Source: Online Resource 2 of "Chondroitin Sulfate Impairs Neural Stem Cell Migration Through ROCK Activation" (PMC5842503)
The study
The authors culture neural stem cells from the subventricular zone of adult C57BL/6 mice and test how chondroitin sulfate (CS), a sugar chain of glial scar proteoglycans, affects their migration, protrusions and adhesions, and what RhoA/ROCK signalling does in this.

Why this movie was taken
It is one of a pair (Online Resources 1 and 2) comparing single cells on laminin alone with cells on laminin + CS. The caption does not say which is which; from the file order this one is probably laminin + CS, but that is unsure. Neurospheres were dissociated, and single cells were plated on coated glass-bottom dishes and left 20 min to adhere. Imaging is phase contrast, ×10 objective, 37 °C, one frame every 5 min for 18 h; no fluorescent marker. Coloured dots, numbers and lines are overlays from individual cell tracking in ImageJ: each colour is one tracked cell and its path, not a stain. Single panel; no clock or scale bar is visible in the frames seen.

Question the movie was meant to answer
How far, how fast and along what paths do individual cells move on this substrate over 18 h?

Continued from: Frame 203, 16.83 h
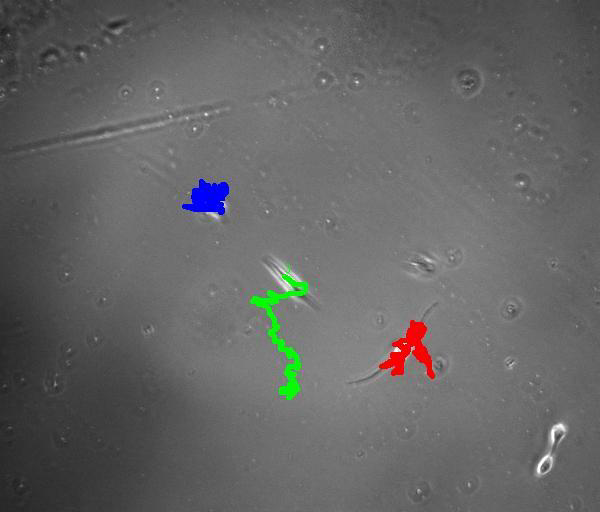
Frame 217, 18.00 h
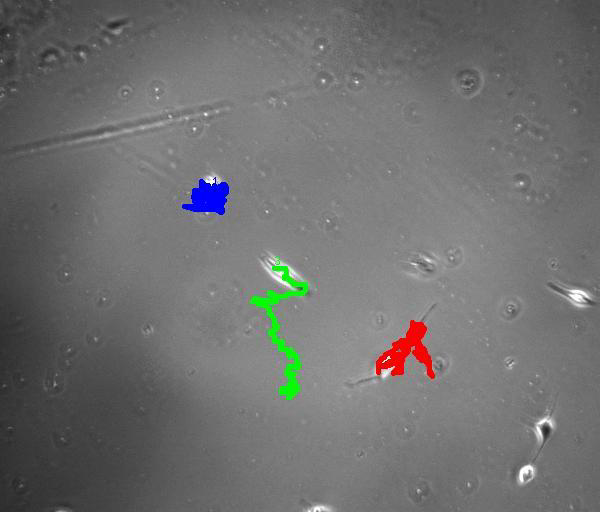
The cells end the movie still able to extend, grip and contract, but lasting direction remains rare. Cell 3 withdraws its tail and shortens into a compact body by about 17.4 h, then stretches again along nearly the same axis, ending only slightly farther on. Unlike cell 9's recoil, this contraction did not reset polarity, perhaps because the front kept its adhesions.

Cell 5's balance breaks after 17.25 h: its body slides down the lower process while both tips hold, so myosin probably pulls it toward the stronger anchor. Cell 1 shifts across its small territory after 17.58 h, active but confined.

The lower untracked body is a ball from about 17.0 to 17.5 h while the upper spreads into a pointed cell; their tether thins until it is hard to see, then shows again. By 17.67 h the lower body has drawn out into an oval without dividing, so mitotic rounding is unlikely, and such different behaviour favours two cells over one beaded cell. A newcomer, or a returning runner, enters process first, its body following by 17.83 h.

One dish alone cannot tie this wandering to CS.

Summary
Neural stem cells here crawl by extending actin-driven processes, gripping the substrate and pulling the body up, probably with myosin, while the rear lets go. At 0 h they are round; by 1.5 h some are spreading, and by about 2.5 h some move. Cells 9 and 3 start later but then crawl well, so slow spreading was not inability. From 3 to 9 h most fronts are short-lived. Opposed processes stall the body until one end fails, and in cell 3 the newer anchor can be the one that goes. Cell 9 stretches, then recoils into a ball (about 6.0 and 9.0 h) and respreads in a new direction. Cell 5 reverses by turning its rear into a front. Cells 7, 9 and 8 make longer runs and their tracks end at the field edge at about 10.7, 14.1 and 14.6 h. Cells 3, 5 and 1 are followed to 18 h, all still active: cell 3 travels, cell 5 shuttles, and cell 1 stays local. Throughout, direction is what most cells fail to keep.

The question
The movie answers this partly. The cells are motile, but mostly along bent or backtracking paths. In mean starting cell widths, cell 3 ends about nine from its origin, while cells 5 and 1 end two to three away. Cells 7 and 8 are about six away when lost. Cell 9 is about five away at 14 h, after a path roughly four times as long. Cell 3's net rate is about 0.5 width per hour, but jumps make averages misleading: cell 9 covers nearly four widths in 45 min. No scale bar means no true speeds. Three of six cells leave early, so late tracks favour stay-at-home cells. In the paired movie, if its magnification is the same, the four tracked cells end or leave view about 8 to 17 widths away, and some show long processes within the first hour. That fits CS hindering the cells here, as CS proteoglycan coatings slow adult neural stem cells in other work [PMC9677607], but which dish carries CS is unstated and a few cells from one dish each prove nothing.

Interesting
Cell 9 twice rounds after its rear detaches and then respreads along a new axis, whereas cell 3's contraction near 17.4 h keeps its axis. Surviving front adhesions may preserve polarity. The events are clear; the cause is a guess. Imaging labelled paxillin and actin, with and without a ROCK inhibitor, would test it.

Cell 5 repeatedly revisits the same short paths. It may follow matrix or adhesions it left behind, or its long-held processes may simply pull it back; its old lower process never fully withdrew before the body returned to it at about 13 h. I am fairly sure of the retracing, unsure of the reason. Staining for deposited matrix, or flowing naive cells over used tracks, could separate these.

The untracked group stays linked by a thin tether while its members pull apart and draw together (13.92 to 18 h). It could be cell adhesion, an unfinished division or one beaded cell; two or more joined cells seems likeliest, with moderate confidence, since three bodies are seen at the start. Nuclear and membrane labels, plus midbody and cadherin staining, would decide.

